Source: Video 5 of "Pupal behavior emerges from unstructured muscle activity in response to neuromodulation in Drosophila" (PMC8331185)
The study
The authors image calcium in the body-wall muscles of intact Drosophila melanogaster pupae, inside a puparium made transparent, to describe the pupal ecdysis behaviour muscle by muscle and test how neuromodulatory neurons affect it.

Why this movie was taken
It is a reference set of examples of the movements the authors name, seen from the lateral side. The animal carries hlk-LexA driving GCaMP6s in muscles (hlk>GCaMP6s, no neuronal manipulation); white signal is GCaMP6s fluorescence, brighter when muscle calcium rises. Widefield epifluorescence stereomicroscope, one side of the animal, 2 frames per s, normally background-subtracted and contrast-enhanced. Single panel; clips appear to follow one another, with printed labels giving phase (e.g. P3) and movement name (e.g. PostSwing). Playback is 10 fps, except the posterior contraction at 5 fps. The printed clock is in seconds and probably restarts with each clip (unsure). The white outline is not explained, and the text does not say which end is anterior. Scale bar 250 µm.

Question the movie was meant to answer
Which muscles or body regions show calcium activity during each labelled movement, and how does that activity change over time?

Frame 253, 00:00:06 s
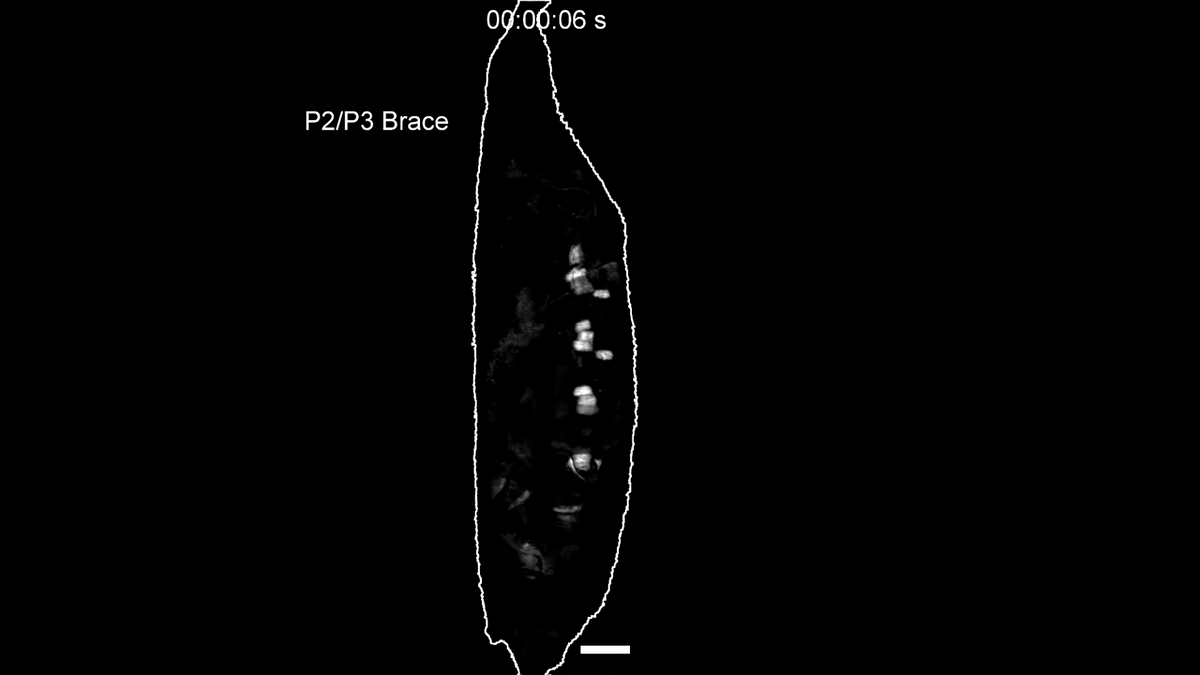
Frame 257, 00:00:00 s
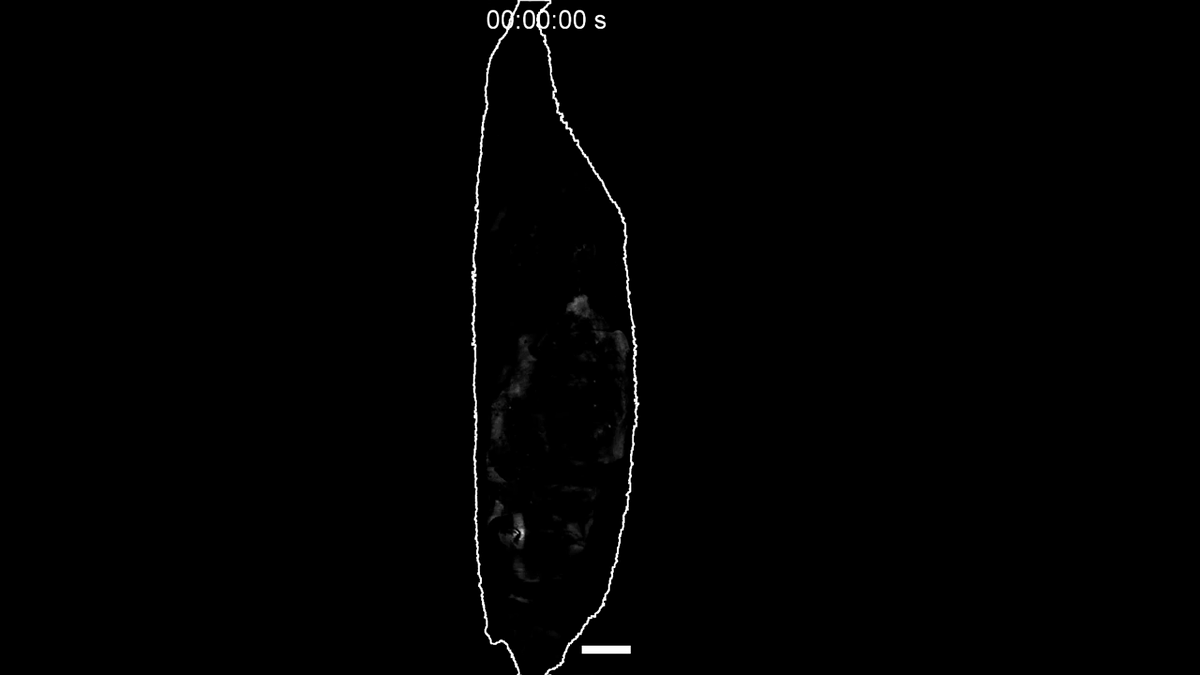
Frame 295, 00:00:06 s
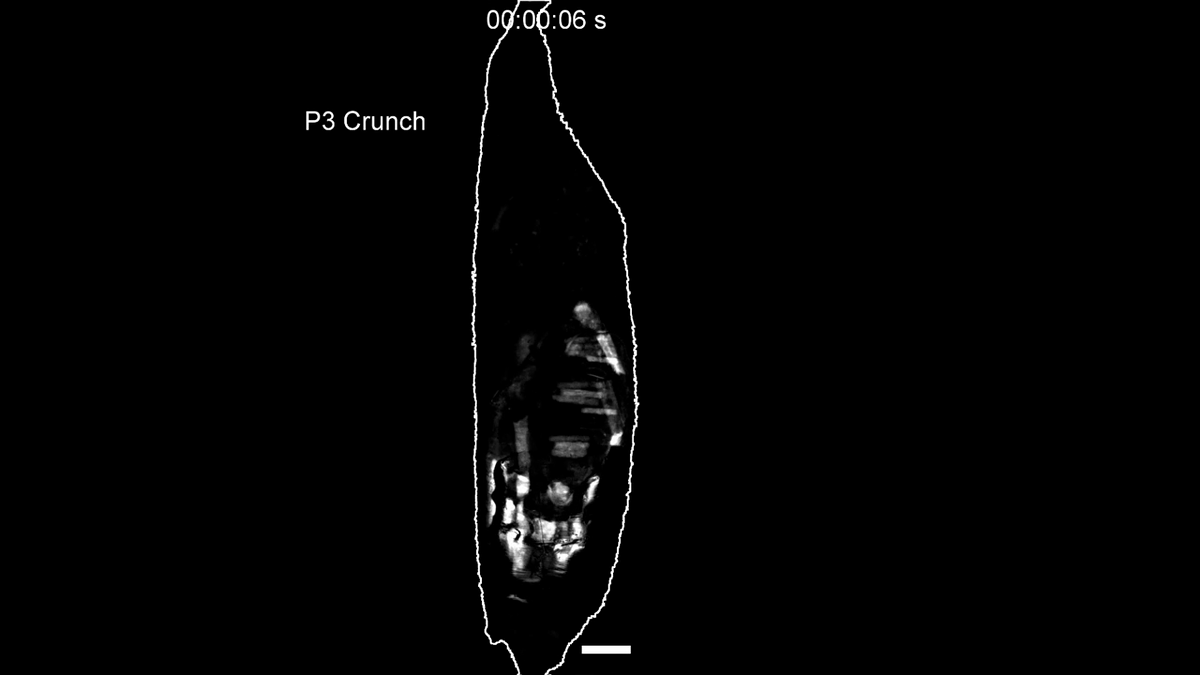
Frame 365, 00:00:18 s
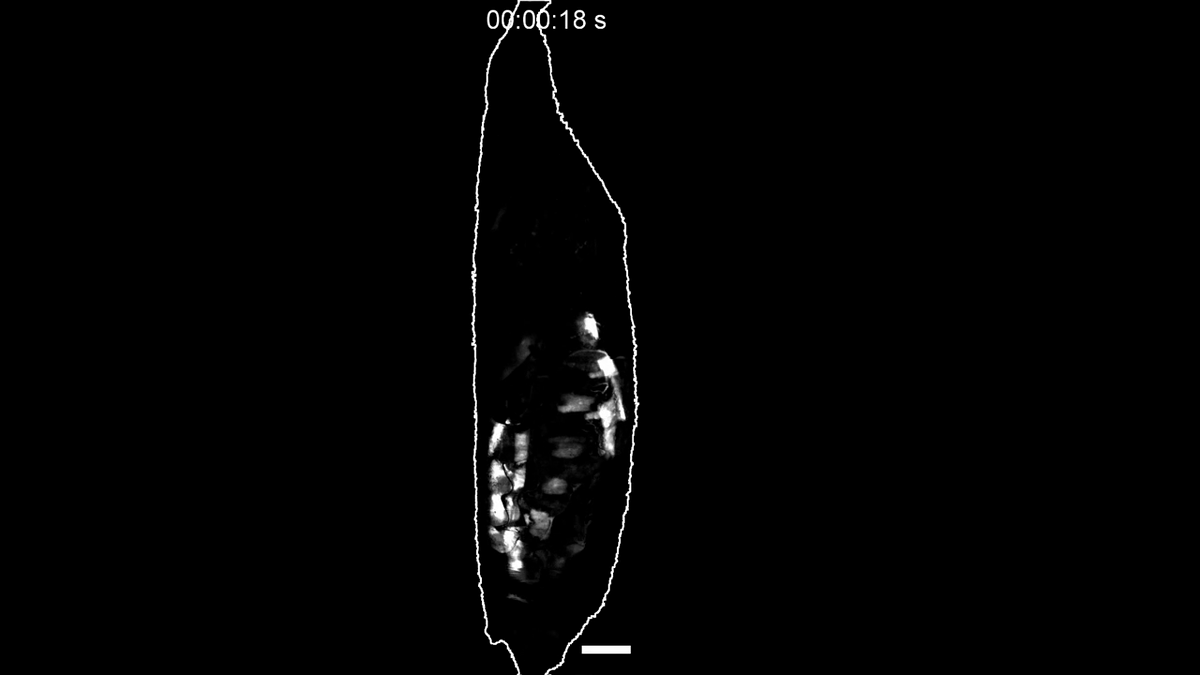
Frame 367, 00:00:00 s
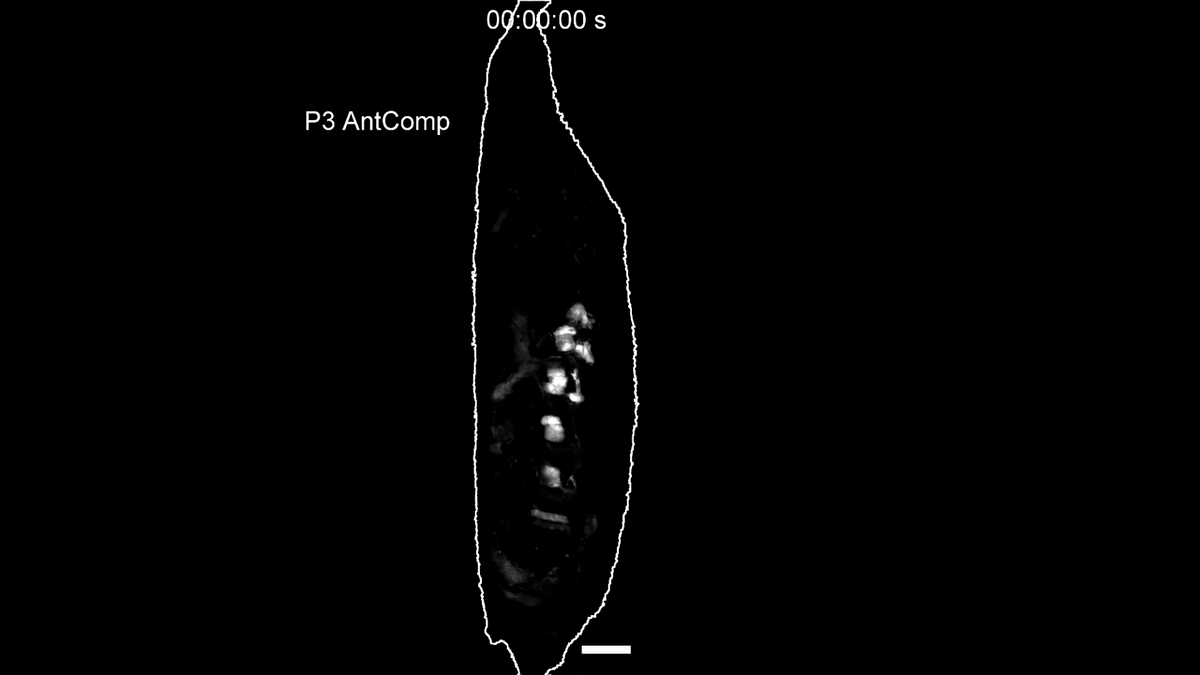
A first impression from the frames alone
Transverse groups and the muscles between them act as separable modules. In RollCon (frames 92-115) bright spindle-shaped fibres alternate with the transverse groups. In Brace the transverse groups are intense and short while the spaces between them stay dark. In AntComp the posterior border of the active zone shows spindle or oblique fibres lit without comparably compact transverse groups. Each set is therefore seen without the other, and named movements could be assembled by combining modules rather than by scaling one segmental programme. Both sets run roughly across the body axis, so a simple 'transverse' category hides this.

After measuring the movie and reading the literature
Neighbouring side-muscle groups can fire separately
In fly pupae shedding their old skin, the stacked crosswise muscles of each segment lit up without the crosswise muscle at the segment border in the one Brace example, while in other movements the two mostly light together, and the source paper already lists them as separate units.

What could not be tested comes first: no other movie available is labelled as containing a Brace or AntComp, so each rests on one clip, and the cause (separate motor neurons or circuits) is untested. The strongest counter-evidence is that the two muscle sets usually work together.

On each side of each segment of a fly pupa there is a stack of short crosswise fibres, and at the segment border one longer crosswise fibre. The first reader saw these light separately and proposed that movements are built by combining them.

In the one Brace clip, 4 of 4 main stacks brighten while 4 of 4 spaces between them stay at 0-3 grey levels, dark at five-fold gain. Fig 4D, from the same recording with more background, agrees. The movie is floored near zero, so weak signal cannot be excluded. In RollCon both sets overlap, with some offset onsets.

The AntComp description needs correcting. The clip opens with compact stacks alone; border and oblique fibres join from about frame 385, and most of the zone then shows both. Only 1 of 3 border positions, the rearmost, is lit beside weak stacks (89 to 29 in front, 40 to 0 behind), where body movement may contribute. So the claim "each without the other" is clear for stacks alone and weak for border fibres alone.

By position the stacks are M21-M23 and the border fibre M8; the supplement gives M8 and M21-24 different motor neurons. In Video 4, before ecdysis, stack and border fibre correlate at 0.69-0.81 in 4 of 4 segments. Stack-only samples were 14 of 86 and border-only 34 of 117, with 0 of 18 stack-only in one segment (thresholds and boxes make these approximate). They are coupled but separable, not independent.

The paper already frames it this way. M21-23 is syllable PME2; M8 is a syllable alone and part of PME1, PME5, PME7 and PME8; PME2 is outlined in Brace and PME7 in AntComp; their timing in RollCon differs. PME2 has eight ticks over eight movements, so no movement lacks it. Larval work had found co-active groups that change with behaviour (PMC6994239) and lateral transverse muscles co-contracting across segments (PMC10409504).

One small residue remains. The text includes M8 in the Brace, but in this example its position is dark, and the additional lit fibre sits where M24 would. A wording slip, processing loss or bout variation would each explain it; raw data from many Braces would decide. Several related figures, including Figs 2, 3 and 8, were left unopened when the calls ran out.

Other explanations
(1) One ordered programme with shifting phases rather than modules (0.3 as the main account; not excluded). For: P0 correlations, RollCon overlap. Against: no M8 detected for the whole 1 of 1 Brace clip.
(2) M8 weakly active in the Brace but lost to background subtraction (0.2). For: floored display, and the text names M8 in the Brace. Against: Fig 4D, which keeps some grey background, shows no lit fibre there, but it is the same recording. Raw data needed; not available here.
(3) The AntComp border fibres are M21-23 seen obliquely (0.05). Against: border fibre and compact group are both visible as separate objects at anterior positions (frames 393-423); the paper labels the border ones PME7. Movement at the rear edge keeps it possible there.
(4) CCAP acting directly on M21-23 but not M8 produces the Brace pattern (0.1, untested). For: receptor reporter on M21-23 only, CCAP-evoked calcium. Against: the Brace is a brief sequence while the CCAP response lasts minutes; the M24-like fibre, shown without receptor, is lit; Brace movements are still scored after bursicon-neuron suppression.

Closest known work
Nearest: PMC8331185 (source, opened): same muscles, movements and syllable idea. What is left as new: only the unsettled mismatch that M8 is not detected in the one example Brace. PMC6994239 (opened, passages): larval muscles form co-active groups that differ between forward and backward crawling and cut across spatial groups; MN8 and the LT motor neurons are listed separately with partly shared premotor inputs; larva, not pupa. PMC10409504 (opened, passages): larval LT muscles co-contract in all segments between crawling waves, controlled by A26f/A31c; no M8 contrast in what I read. PMC13615696 (opened, passages): a subset of muscles is recruited in larval rolling; LT motor neurons form separate connectivity communities. PMC4980426 (abstract only): sequential recruitment of motor pools through selective inhibition.

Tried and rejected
Hidden signal between groups at 5x gain: none found, but the display is floored. Oblique view of the same transverse muscles: rejected at anterior positions, both seen at once. Mutual exclusion: rejected by anterior AntComp, RollCon and P0 correlations. Independence: not supported, r = 0.69-0.81. Video 3 as an independent repeat: not used. Not run: co-activation across animals, and any driver or silencer experiment.

